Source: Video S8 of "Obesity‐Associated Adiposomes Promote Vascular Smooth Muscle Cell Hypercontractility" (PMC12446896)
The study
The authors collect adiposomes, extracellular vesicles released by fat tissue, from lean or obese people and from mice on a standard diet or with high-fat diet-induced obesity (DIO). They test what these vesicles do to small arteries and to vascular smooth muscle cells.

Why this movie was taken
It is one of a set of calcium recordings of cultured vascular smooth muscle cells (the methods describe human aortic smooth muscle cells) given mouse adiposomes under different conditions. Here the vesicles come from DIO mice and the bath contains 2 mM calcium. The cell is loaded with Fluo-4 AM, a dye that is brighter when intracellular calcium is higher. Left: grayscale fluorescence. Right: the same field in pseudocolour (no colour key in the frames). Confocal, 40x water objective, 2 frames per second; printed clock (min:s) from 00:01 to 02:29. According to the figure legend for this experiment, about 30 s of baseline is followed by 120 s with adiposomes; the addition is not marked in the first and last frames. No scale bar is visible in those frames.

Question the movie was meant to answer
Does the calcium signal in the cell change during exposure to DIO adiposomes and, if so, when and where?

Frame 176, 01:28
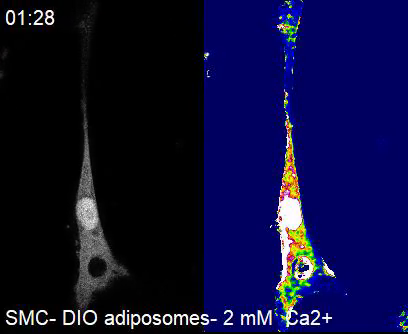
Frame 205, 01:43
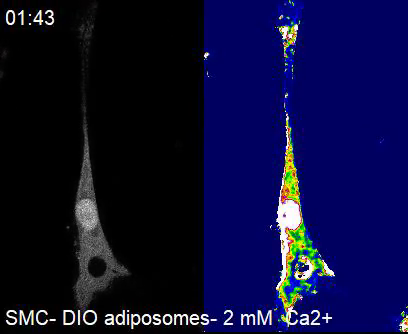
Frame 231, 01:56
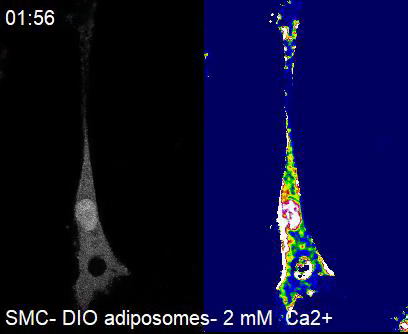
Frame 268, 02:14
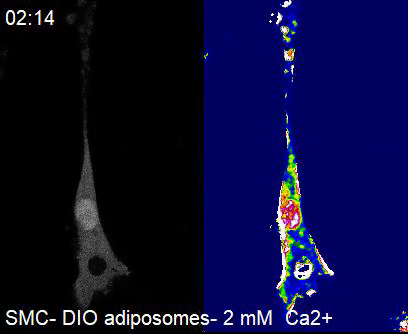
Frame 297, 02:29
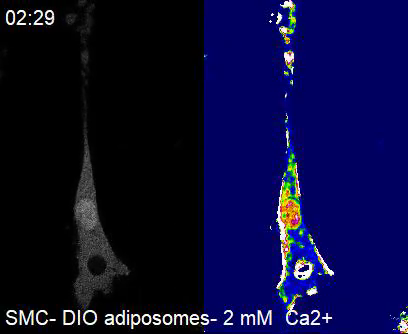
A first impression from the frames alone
The far process turns granular and gathers into beads while calcium in the body is falling. The frames show an even process until about 01:38. It then becomes granular, and compact swellings appear between dimmer stretches; one bead keeps brightening to the end while the body dims. Fading fluorescence alone cannot make beads, and focus change would not readily gather signal into them. A pearling or blebbing response after the transient is probable: calcium can weaken the actin cortex, and added lipid vesicles could alter membrane tension. Both causes are guesses; phototoxicity is a rival. Bead brightness may be volume, not calcium.

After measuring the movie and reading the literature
Thin muscle-cell arm beads up as calcium falls
In 2 of 6 filmed smooth muscle cells given fat-derived vesicles, the long thin arm broke up into beads or bubbles after a calcium surge; the cause is untested, and a third cell grew similar bubbles mainly around its body with no evident surge.

What is untested comes first: no movie shows cells without vesicles, none carries a volume dye or z-stack, and there is one cell per condition. The cause of beading cannot be settled here.

The shape change itself is real. In S8 the main bead gains 56% in summed brightness between frames 198 and 282 while the cell body loses 23%. A round bleb also emerges beside the arm and grows. Total arm signal stays roughly level. The bead drifts toward the body at about 0.15 pixels per frame, suggesting retraction, which the first reader did not mention.

The starting point was misdescribed. The arm lost most of its signal early, with a sharp step at frames 53-57 shared by another thin edge, while the thick body barely changed; it returned with the calcium rise. A shift of focus or height is likely. That weakens colour ratios in thin regions, and the roughness measure rose in that phase too. It does not readily make travelling, growing beads.

Bead strings formed in 2 of 6 cells. S5, with obese-donor vesicles, is clearer: the calcium transient comes at frame 56, five measured blebs begin at frames 91-115 at fixed sites, some off-axis, and the shaft empties. The count by calcium cuts both ways. Strings formed in 2 of 3 cells with a transient and in none of 3 without an evident one, which favours calcium. Yet S9 had a transient without a new string, and S4, with lean-donor vesicles and no evident transient, grew blebs at similar times, mainly around the body. So a transient is not needed for blebs in that cell, but it may help a process bead. S7 stayed smooth; S9 and S10 were lumpy before treatment.

Young S5 blebs are 2.2-2.7 times brighter than the same shaft site before (four sites), five times at one off-axis site, and then dim. The nearest paper opened reports raised calcium in expanding blebs of cancer cells. One dye cannot prove the same here. What remains new is only the setting.

The passages read do not describe beads, though Figure 5 prints them as hot spots. My attempt to find a late rise in approximate figure regions failed, so the idea that blebs were scored as calcium events is unsupported. Fig S5 could not be opened.

Verdict: real, partly misdescribed, probably ordinary blebbing and retraction; calcium, light and vesicles all remain possible causes.

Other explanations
(a) The transient weakens the cortex (about 35%). For: 2 of 3 cells with a transient form strings, 0 of 3 without; in S5 blebs start 35-59 frames (about 17-30 s) after the transient at frame 56, in S8 beads come about 50-60 s after frame 126. Against: S9 has a transient but no new string; S4 blebs without one.
(b) Phototoxicity (about 30%). For: repeated 488 nm scanning, gradual onset. Against: S7 smooth; laser dose unknown; no light-only control.
(c) Vesicles or their ROS (about 20%). For: all cells received vesicles. Against: S7 shows none, and S9 and S10 cells were lumpy before addition; no vehicle control.
(d) Focus change alone (about 10% for S8). For: thin parts dim and return together; roughness also rose while dim. Against: beads translate and grow, an off-axis bleb enlarges, and S5 shows spheres at fixed sites.
(e) Codec or display artefact (under 3%): lasts more than 40 frames; recurs in a larger-format movie.
(f) Bead brightness is local calcium (possible, untested). For: 4 S5 sites peak at 2.2-2.7 times their own pre-bleb peak, one off-axis site at 5 times, then dim, most while widening. Against: one dye cannot separate calcium from thickness, dye concentration or organelle exclusion, and in S8 peak and size rise together.

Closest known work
Nearest opened: PMC7817837: expanding blebs of DLD1 cells show a sharp calcium rise via STIM-Orai1; ionophore or thapsigargin enlarges blebs. Same: bright young blebs in a calcium signal. Different: cancer cells, reversible blebs, RFP control. Left as new: only the setting, blebs along a process of vesicle-treated smooth muscle cells (2 cells).
PMC13083957 (opened): same group's follow-up, GCaMP-high expanding blebs and CaMKII; same differences.
PMC11853634 (opened): light exposure makes fibroblast mitochondria pearl; same as a light-induced beading, different organelle and dye.
PMC11706780 (abstract only): axon pearls from membrane mechanics.
PMC3443220 (abstract only): receptor-driven blebbing in HEK293.
Nine title/abstract searches gave no paper on adiposomes and smooth muscle beading; that is a limited search.

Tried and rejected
LoG spot counts did not discriminate: S5 19-26 throughout although blebs plainly formed; S8 10 to 17-23; S7 also rose, 8 to 14; S4 flat. Along-process roughness rose in S5 (0.07 to 0.46), S4 (0.12 to 0.22) and, less, in smooth S7 (0.06 to 0.10), so dimming contributes. Late-minus-early peaks also picked clock digits and cell edges; the 43 peaks in S7, 41 in S9 and 8 in S10 were not checked one by one, so small body blebs there are not excluded. Among 24 S5 detections, 8 shaft sites half-rise at 119-149; others follow the transient or are background. Debris as focus marker was inconclusive. Fig 5E late rise not reproduced. The S4 body trace printed one value through a coding slip, so absence of a transient there rests on movie mean and Fig 5D. An earlier draft gave 3-5 times for bleb over shaft by comparing a peak with a mean; replaced by like-for-like ratios. It also underweighted the 2 of 3 versus 0 of 3 split by transient; causal odds changed.

